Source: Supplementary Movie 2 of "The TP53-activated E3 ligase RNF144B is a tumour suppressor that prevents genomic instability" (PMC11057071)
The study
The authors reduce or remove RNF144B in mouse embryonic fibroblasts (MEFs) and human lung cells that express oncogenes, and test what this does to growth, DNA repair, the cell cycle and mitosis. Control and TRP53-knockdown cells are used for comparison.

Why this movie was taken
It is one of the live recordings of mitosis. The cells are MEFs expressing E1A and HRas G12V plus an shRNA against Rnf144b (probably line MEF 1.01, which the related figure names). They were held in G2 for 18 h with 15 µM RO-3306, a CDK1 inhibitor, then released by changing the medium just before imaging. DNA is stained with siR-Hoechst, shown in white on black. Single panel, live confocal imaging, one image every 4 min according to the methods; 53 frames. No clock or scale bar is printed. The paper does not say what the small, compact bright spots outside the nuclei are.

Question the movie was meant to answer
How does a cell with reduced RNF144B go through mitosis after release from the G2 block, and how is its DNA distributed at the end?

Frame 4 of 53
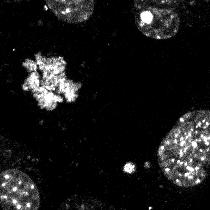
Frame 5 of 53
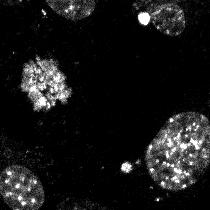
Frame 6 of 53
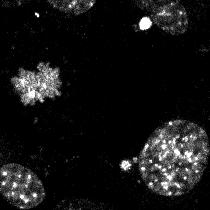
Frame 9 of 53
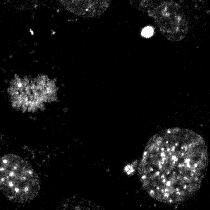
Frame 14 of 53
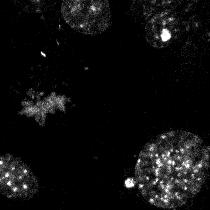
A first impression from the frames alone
A persistent rod-like DNA-stained body closes steadily on the dividing chromosomes and reaches the fourth set at anaphase. The notes do not mention this body. In most frames from 4 to 20 a tiny bright rod lies on the same side of the chromosome mass. It starts about one nuclear diameter away and ends at roughly half that. It follows the mass sideways as the cell shifts, while the distance shrinks over about an hour, so it is probably in or on this cell and not free debris. Its largest step comes between frames 20 and 21, during anaphase, when it lands on the fourth mass; it is still there at 23 and 24. It stays intense while the chromosomes dim, so it is either much more compact or at a different height. Possible identities are an extrachromosomal or broken chromosome fragment, an endocytosed DNA particle carried towards a pole by dynein, a particle drawn in on the cell surface as the cell rounds, a bacterium, or a dye crystal. If it is cargo moving along astral microtubules, it would mark a pole near the fourth set.

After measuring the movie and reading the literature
A bright particle rides with a dividing cell
In one cell dividing four ways, a tiny bright rod moves in step with the chromosomes and comes closer to them; it is probably a stray particle in or on the cell, but what it is and what moves it were not tested.

What cannot be tested comes first. The movie has one channel, one plane and no cell outline, so the rod's identity, its position inside or outside the cell, and what moves it are unknown. The case is one rod in one cell.

What is seen is solid. In a mouse fibroblast with reduced RNF144B, a thin body about 6.7 px long is tracked without a gap from frame 5 to 20. Its distance to the chromosome centre falls from 74 px at frame 4 to 38 px at frame 20, with 12 of 13 steps inward over frames 5-18. The approach is fast to frame 11 and slower afterwards, so 'steadily' is only partly right. A bright spot of similar size is then on the fourth chromatin mass, 21 px further on, at frame 21. That it is the same body is inferred: brightness agrees, but the rod has turned.

The best evidence that it belongs to this cell is motion. Its 13 steps follow the chromosomes (r = 0.87 after removing the trend) and not three neighbouring nuclei (0.28, 0.07, 0.01), although single axes reach 0.51. The test ends at frame 18 and was not run on other specks. Neighbour sharpness is stable at frames 20-21, so a whole-field focus change does not explain the step; a local height change might.

The first reader missed the end. The spot shifts over the fourth mass and is lost. A rod of the same size is between the daughter nuclei at frame 38, leaves their cluster by frame 42 and lies beside it in frames 47-53. If it is the same body, it did not join a nucleus. Its brightness is a weaker argument than it looks: the peak is clipped and its net signal also falls by about 26%.

A stray particle, swallowed or stuck on and passively carried, is the most likely reading (about 60%). Two results go against a simple version: closing continues after rounding should be over, and a speck riding with a metaphase cell in Movie 1 does not close. None of the four other movies repeats the closing, though three were only sampled. Transport to a pole (15%) and a bacterium (10%) stay open; the imaging medium lists no antibiotic.

No passage or marked figure panel that I found in the paper mentions the rod. Swallowed particles carried through division are known (PMC2535564). What is left as new is one unidentified example, so interest is low. Tubulin, membrane and z-stack imaging with a dye-only control would settle it.

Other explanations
Probabilities exclude one another and sum to 100% with the main reading.
(a) Motor-driven endocytosed cargo moving to a spindle pole, 15%. For: persistent inward motion and the step. Against: closing slows over f11-18, the place on the fourth mass shifts, and the late rod is outside the cluster. Untested: no pole is marked.
(b) Bacterium, 10%. For: rod shape, constant size. Against: no growth or division seen. Culture medium had antibiotics, but the imaging medium as described lists none, and only mycoplasma was tested.
(c) Passing debris with chance coincidence, 7%. Against: step-by-step co-motion. For: both identity links (f20-21, f24-38) are inferred.
(d) Chromosome fragment or extrachromosomal DNA, 5%. Against: starts a nuclear diameter away while chromosomes condense; its brightness is high, though clipped and compared with a mean; the late rod is outside nuclei, if it is the same body.
(e) Drift, focus or codec artefact, 3%. Against: neighbours do not share the motion and keep their sharpness.

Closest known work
Nearest opened: PMC2535564 (passages): swallowed yeast and polystyrene beads followed through division of macrophage-like cells; beads are shared by chance. Same: inert cargo carried through division. Differs: known cargo, macrophages. Left as new: only one unidentified rod beside one four-way division.
PMC8776997 (opened by passages): transfected DNA clusters in dividing HeLa cells; large clusters stay in one cell. It cites earlier work on bias to the younger centrosome, which my search did not find. Differs: known plasmid.
PMC6163544 (abstract only): RAB5 vesicles cluster at spindle poles at mitotic onset; mechanism for rival (a).
PMC3344932 and PMC2360754 (abstracts only): uptake of apoptotic bodies and DNA transfer.
PMC10509460 (opened by passages): SiR-Hoechst plus light causes anaphase bridges; a caution for the movie, not an explanation of the rod.

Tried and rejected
Speck detection and linking in all five movies. Two other elongated tracks were found: Movie 1 f33-43 near (352,22), eccentricity 0.91, length 9.2, not examined further; Movie 4 f38-44 near (97,66), eccentricity 0.90, length 9.1, at about the place of the fragments between the daughters in a check. A faint streak at the right edge of Movie 4 frame 10 was not followed.
Stage drift tested against three nuclei. Whole-field focus change at f20-21 tested; a height change of this cell alone cannot be tested.
Closing test on the Movie 1 speck: no closing; f33 and f38-40 too faint to use.
FWHM along a fitted axis was angle-sensitive and dropped. The frame 3 point of my track is another object and was dropped, as were f25-26 as weak candidates.
Co-motion after f18 and of other specks was not measured; no tool calls remain.

